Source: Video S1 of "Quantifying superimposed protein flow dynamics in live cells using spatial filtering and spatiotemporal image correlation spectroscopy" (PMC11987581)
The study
The authors combine spatial image filters with spatiotemporal image correlation spectroscopy (STICS) to measure protein flows in live-cell fluorescence movies.

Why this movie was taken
It belongs to the nonmuscle myosin II data. The frames are labelled HUVEC mRuby3-MYL9: an hTERT-immortalised human umbilical vein endothelial cell stably expressing myosin regulatory light chain fused to mRuby3, shown in greyscale, with no treatment mentioned. The reporter marks both active myosin filaments (puncta along actomyosin bundles) and inactive, diffuse cytoplasmic myosin. Widefield, 60x oil objective, acquired every 15 s. Single panel. The clock (m:s) reads 00:00 in both the first and last usable frames, so the movie may loop or show one time point processed in different ways. The scale bar is unlabelled, probably 10 µm.

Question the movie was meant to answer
How is the myosin signal distributed in the cell, and what changes in its pattern or intensity, at fine and coarse scales, as the movie plays?

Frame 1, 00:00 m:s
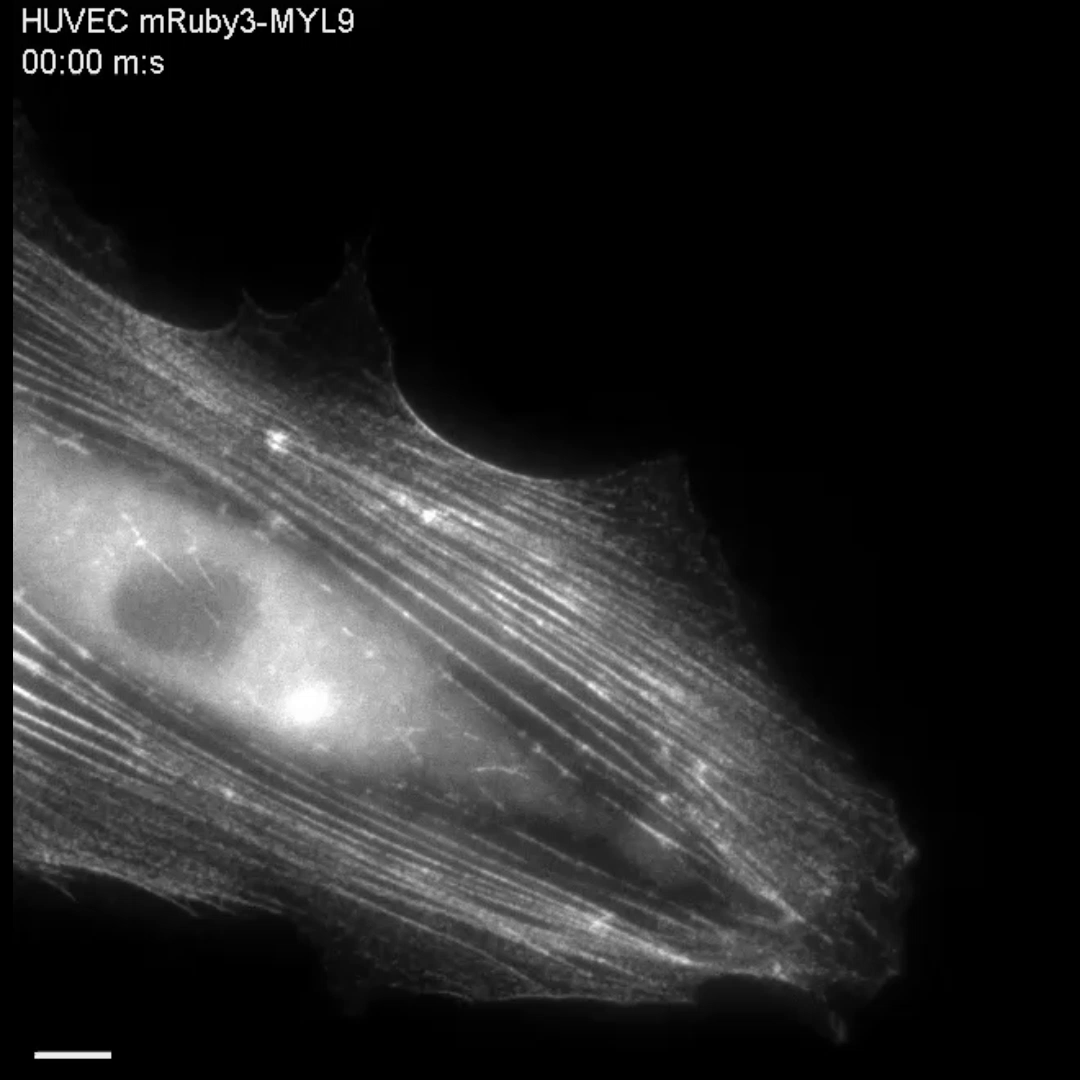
This endothelial cell builds its contractile machinery from nonmuscle myosin II, whose regulatory light chain is tagged here as mRuby3-MYL9. Phosphorylation of this light chain normally favours unfolding of myosin and its assembly into bipolar filaments, which pull on antiparallel actin. In adherent cells, stress fibres anchored at focal adhesions carry that tension, while unassembled myosin diffuses through the cytoplasm and exchanges with the filaments. The reporter marks both pools, so the experiment must separate fine, structured signal from broad haze before measuring myosin flow.

The cell is spread and polarised, with much of its myosin assembled: punctate, roughly parallel bundles flank the cell body and converge toward the tapered end. Concave edges strung between pointed corners suggest tension between adhesion sites, though adhesions are unlabelled. The thin lamellae outside these arcs hold sparse, small puncta, probably individual filaments or small clusters. Around the dark oval, most likely the myosin-poor nucleus, lies a bright diffuse pool, partly because widefield collects light through the thick cell body. A few fine strands cross it, perhaps cortical bundles above or below the nucleus. The compact bright spot beside it could be an aggregate or a reporter-filled compartment. Flow and turnover cannot be judged from one frame.

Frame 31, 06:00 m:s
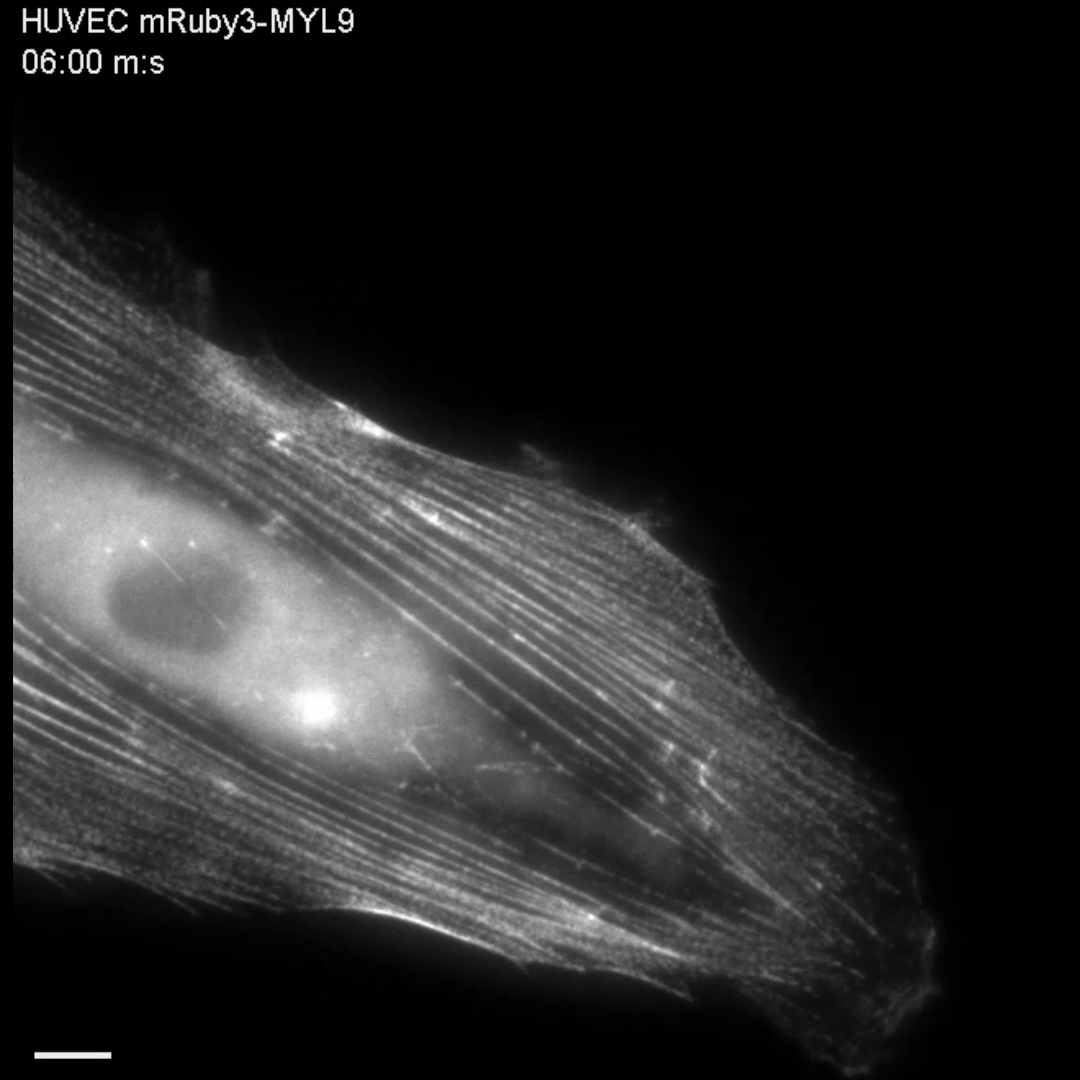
The cell is drawing in its flanks while extending its tapered end, so contraction and protrusion run side by side. The thin side lamellae retract and their pointed corners collapse. The largest corner mostly holds until about 01:45, shortens by 02:45 and is nearly gone by 06:00. Such delayed collapse would fit adhesions yielding under actomyosin tension, with faint tags left outside the margin, perhaps retraction remnants. Just rearward of it, the same flank instead pushes out a thin, speckled lamella.

MYL9 signal brightens along both retracted edges, most sharply by 06:00. Myosin may be gathering into new edge bundles, but folding and thickening of the lamella would also brighten a widefield image. At the tapered end, a myosin-poor lamella advances and broadens, probably driven by actin polymerisation.

The inner stress fibres stay intact, so the large changes are peripheral, but they are not fixed: those along the lower flank creep about 0.7 µm toward the cell axis (taking the bar as 10 µm), probably drawn in with the contracting margin. One fine strand over the nucleus fades. The advancing clock and changing cell shape confirm a real time series.

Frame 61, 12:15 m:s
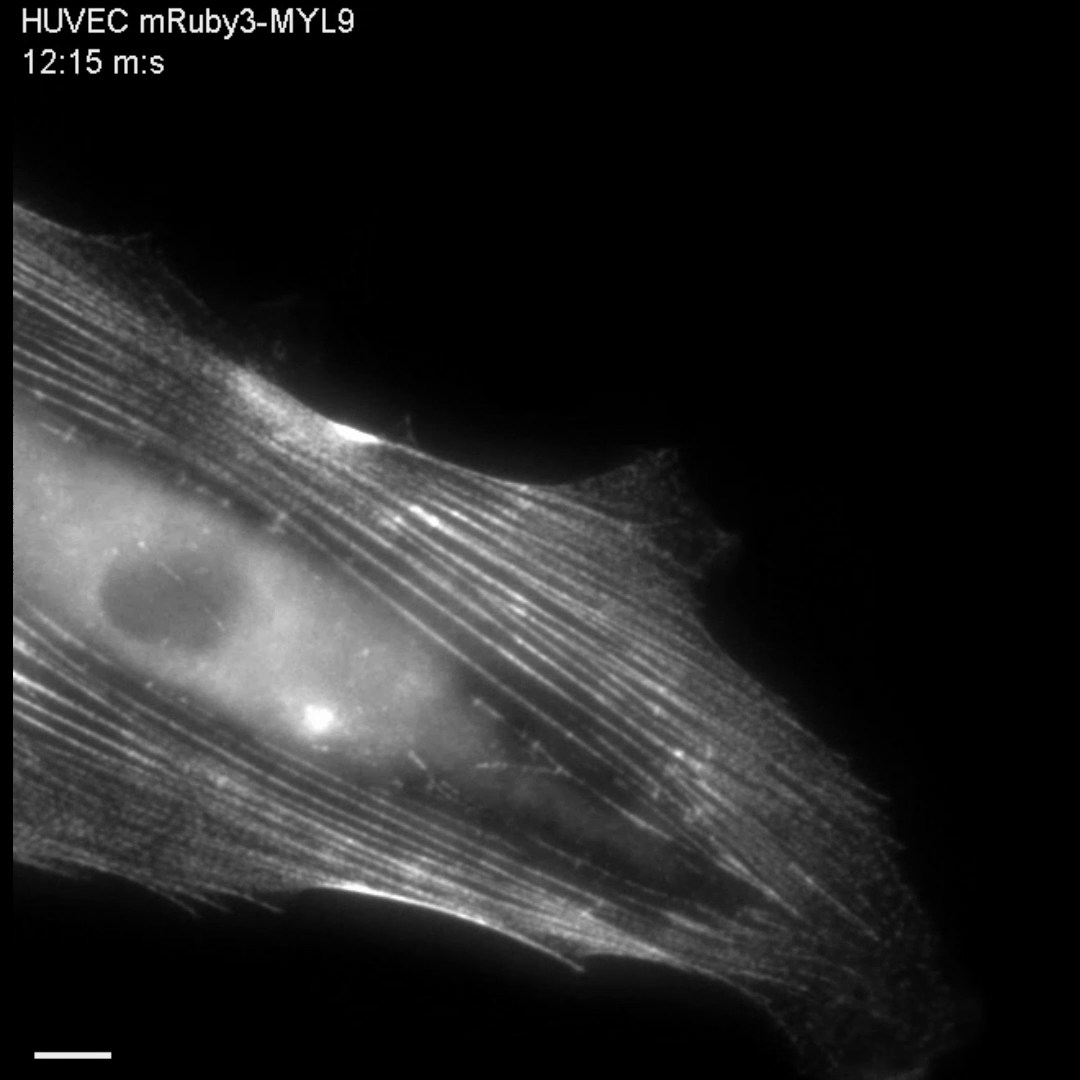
The cell reverses locally from retraction to protrusion: its upper flank, which had been drawing in, sends out a new myosin-poor lamella. A small tuft at the shoulder grows into a pointed projection by about 09:00, then broadens into a two-cornered fan by 11:00. Actin polymerisation probably drives it, with sparse MYL9 puncta inside the fan suggesting early filament assembly behind the advancing edge.

Elsewhere the flanks stay contractile. Just rearward of the fan, MYL9 concentrates into an intense, compact edge segment, while irregular clusters beneath it disperse or merge. The opposite margin keeps its bright arc, but an outer point near the tip pulls back, leaving a sharp corner between two concave edges, as expected if tension bows the margin between remaining adhesions. At the tip, the ruffle-like edge fades as the lamella spreads slightly farther.

The central stress fibres largely persist, and irregular patches among them near the tip give way to straighter bundles, perhaps through myosin realignment. The perinuclear pool changes little.

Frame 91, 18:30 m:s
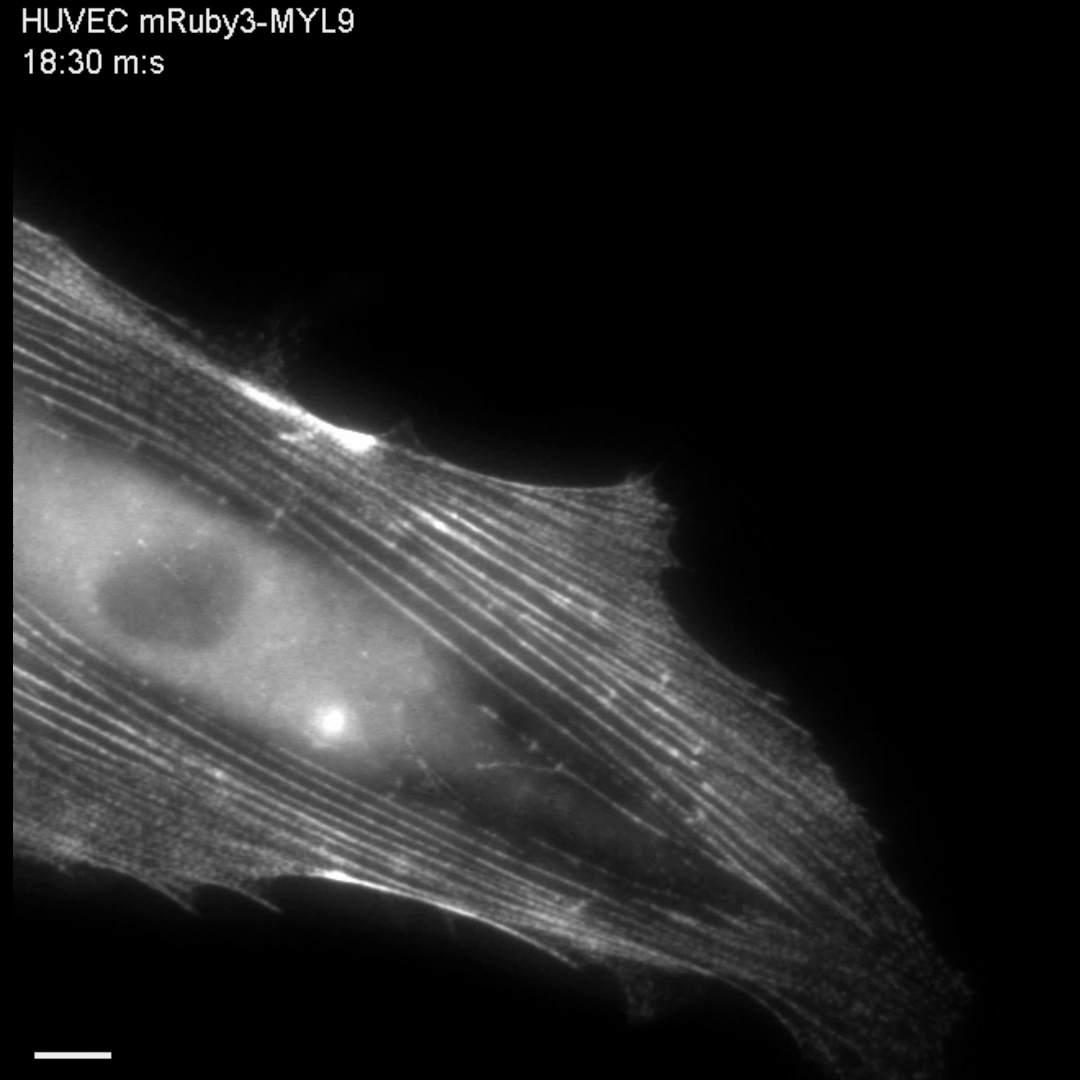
The cell converts its new protrusion into contractile territory, and a pulse of myosin crosses its rear lower flank. From about 15:00 MYL9 brightens where that flank leaves the field. The brightening, about 25% above its surroundings at its strongest, travels some 10 µm tipward between 16:30 and 18:30 (bar taken as 10 µm), fading as it goes. The fine puncta it passes through do not move tipward, so myosin is probably assembling and dispersing in sequence along the flank rather than being carried. In other migrating cells, propagating Rho GTPase waves have been reported (PMC7380942); Rho activity is not reported here.

The shoulder fan stops spreading: its outer corner draws back from about 14:15, while puncta fill the fan and line up into fine bundles continuous with the stress fibres behind it. The tip lamella also gains puncta as its lower side becomes more concave, so both former leading edges are now probably under myosin load. Along the upper flank, the rearward lamella collapses and the diffuse MYL9 patch condenses into a bright marginal band. The lower margin scallops more deeply between persistent points, its bright arc shortens, and a small myosin-poor tuft emerges late, near the tip.

The nucleus stays nearly put while the lower stress fibres keep creeping inward. The bright perinuclear spot becomes rounder and drifts about 2.5 µm tipward, suggesting a mobile cytoplasmic body.

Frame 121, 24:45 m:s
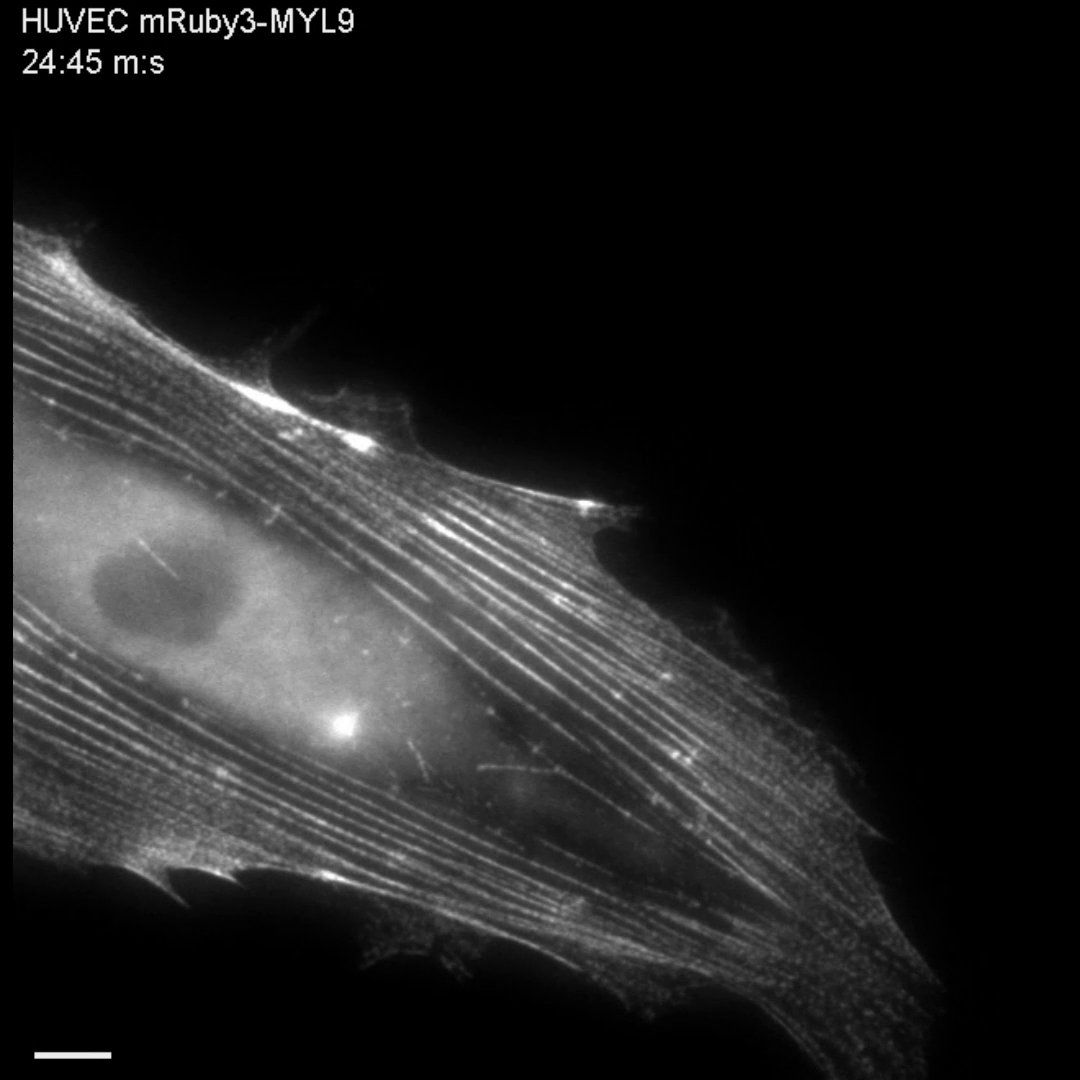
The cell finishes dismantling the shoulder fan and moves protrusion to new sites along its flanks. The fan's free edge draws inward throughout, narrowing to a single point by about 22:30. MYL9 concentrates at that point, and by 24:45 a faint tail trails beyond it and a deep notch lies on its tipward side. This fits actomyosin bundles pulling on one remaining adhesion while the rest let go, though gathered membrane could add brightness. The cell tip also pulls back slightly and its upper side straightens, while puncta persist inside.

Myosin also gathers at the rear of the lower flank. As the travelling pulse dies out, MYL9 builds from about 20:30 into a bright patch behind two scalloped points, whose signal rises by roughly half by 24:45 while the more tipward point shortens. Local filament assembly and inward bunching of the retracting edge could both contribute.

Myosin-poor ruffles, probably actin-driven, emerge outside the contractile margins. One appears beneath the lower arc from about 20:30 and already has a concave rim by 24:45, the earlier tuft near the tip broadens, another spreads late beside the upper bright band, and a faint one starts tipward of the old fan at about 23:15. The lower arc shortens and dims, perhaps because its tension is locally relaxing.

The main stress fibres remain continuous, so the internal array outlasts these edge cycles. A fine strand over the nucleus becomes distinct again.

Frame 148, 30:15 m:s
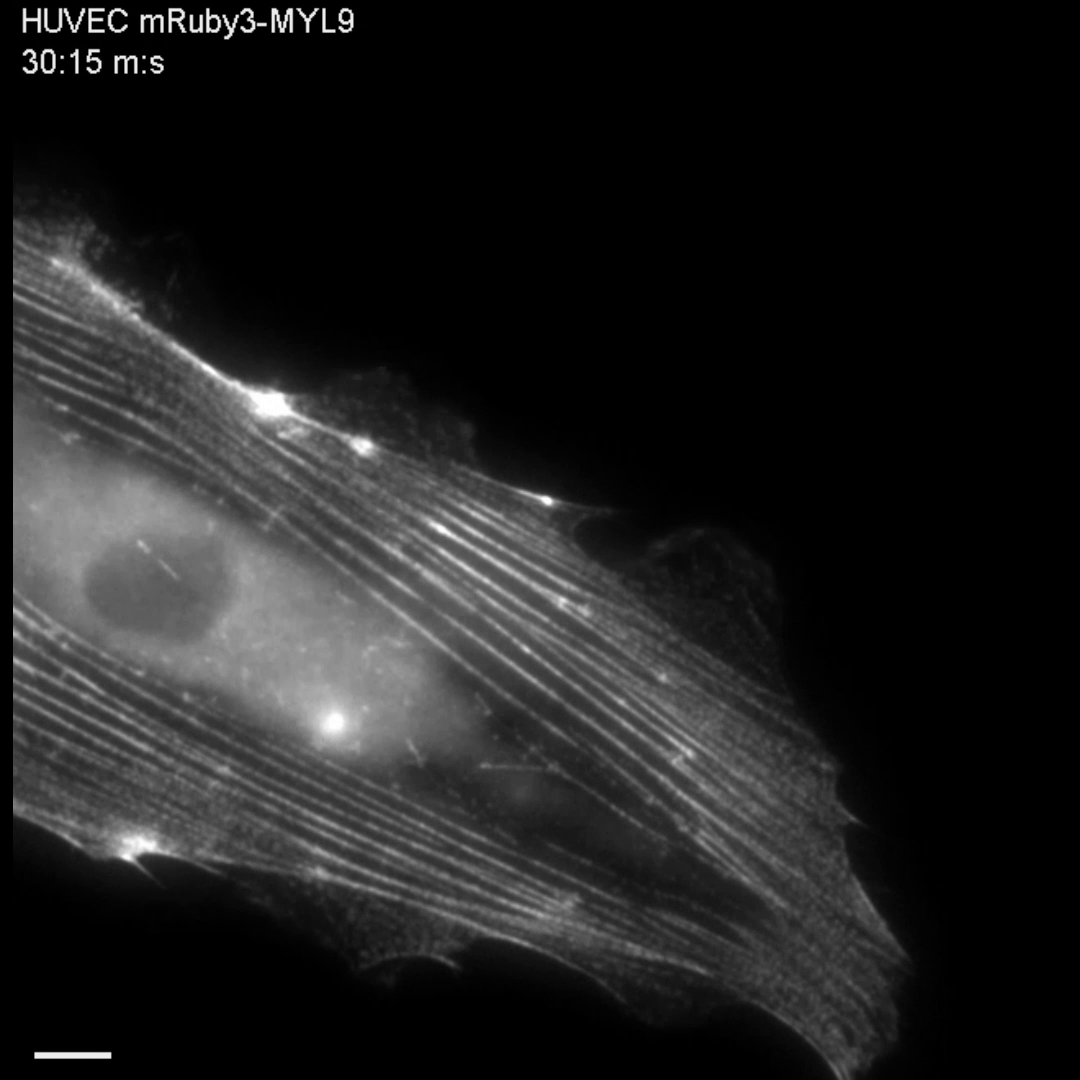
The cell shifts its protrusion to the flanks while its tip pulls back. Just tipward of the old fan, the small ruffle already present bulges from about 25:00 into a broad, myosin-poor lamella that is still spreading at 30:15. The ruffle beside the upper bright band rounds and widens, and another faint one appears farther rearward from about 28:30. Actin assembly probably drives all three, with little MYL9 yet in place to resist it.

Older edges come under myosin load. The fan's last point keeps shortening: its MYL9 focus slides rearward and leaves a thin tail, consistent with a slipping or weakening adhesion. On the lower flank, the ruffle under the arc gains puncta and its concave rim is clearly MYL9-lined by 26:30, repeating the fan's earlier change. Rearward of it, the patch behind the scalloped points condenses into one bright cluster that slides rearward as those points shorten and the margin retracts. In the withdrawing tip, puncta align into fine bundles.

The central stress fibres persist. The perinuclear spot shifts back rearward by about 1.5 µm, so its earlier tipward drift was not sustained.

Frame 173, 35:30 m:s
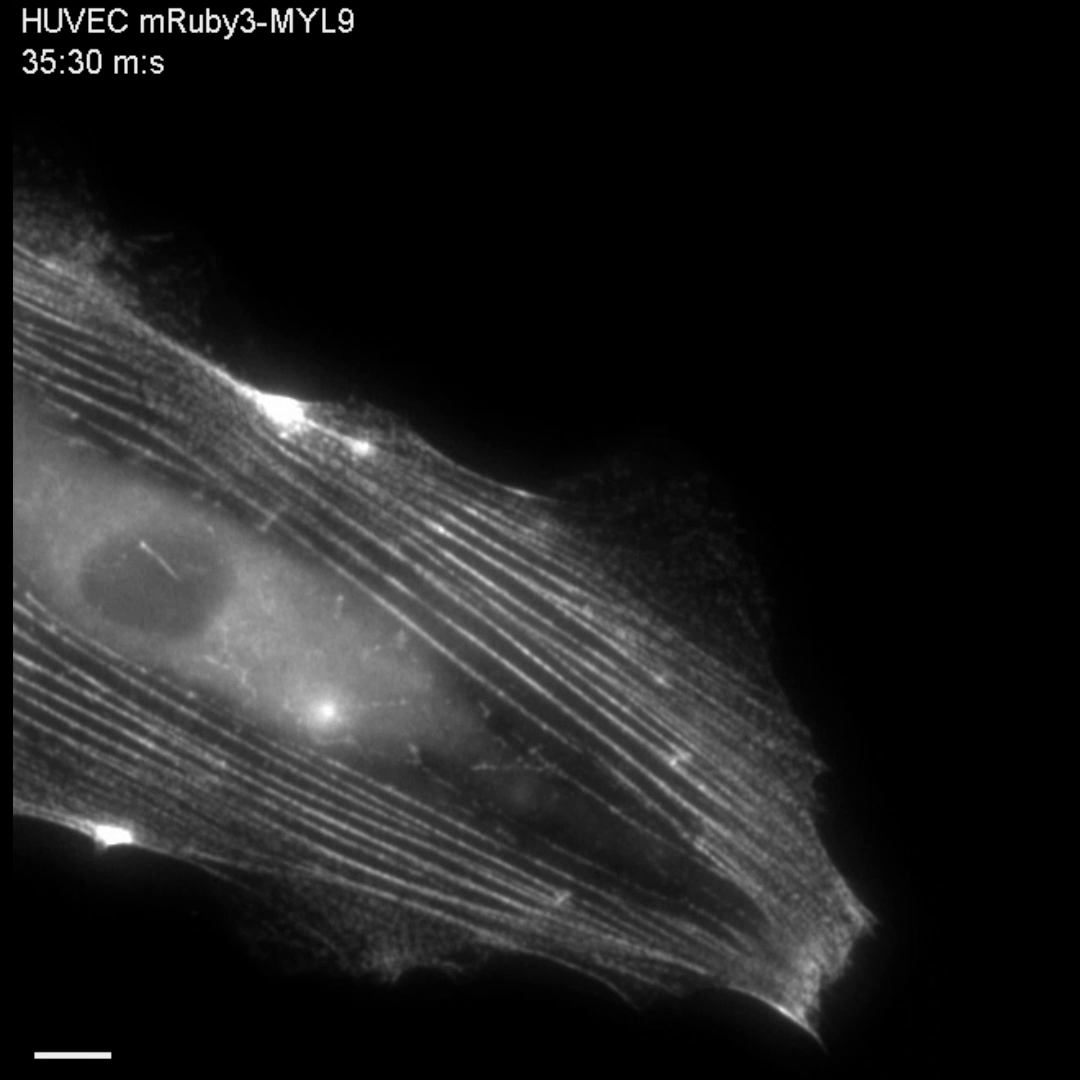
The cell pulls its tip in while protrusion advances over formerly contractile flanks. The tip narrows and retreats, clearly by 33:00. MYL9 brightens inside it and along its concave lower edge, consistent with actomyosin shortening the tip while a trailing corner still holds, though crowding and thickening would also raise the signal.

On the upper flank, the tipward lamella spreads over the notch beside the old fan, and the fan's last MYL9 focus fades to a faint streak, probably as local tension drops. Farther rearward, the edge band dims as a puncta-speckled lamella widens outside it. The ruffle between these sites instead draws down and fills with myosin. Under the lower arc, the concave rim I took for a lasting contractile edge is lost by 35:30, leaving an irregular, puncta-rich lamella, so that conversion was at least partly reversible. The neighbouring bright cluster compacts and slides rearward.

The central stress fibres persist. Short strands over the perinuclear haze sharpen, perhaps cortical filaments assembling or a small focus change.

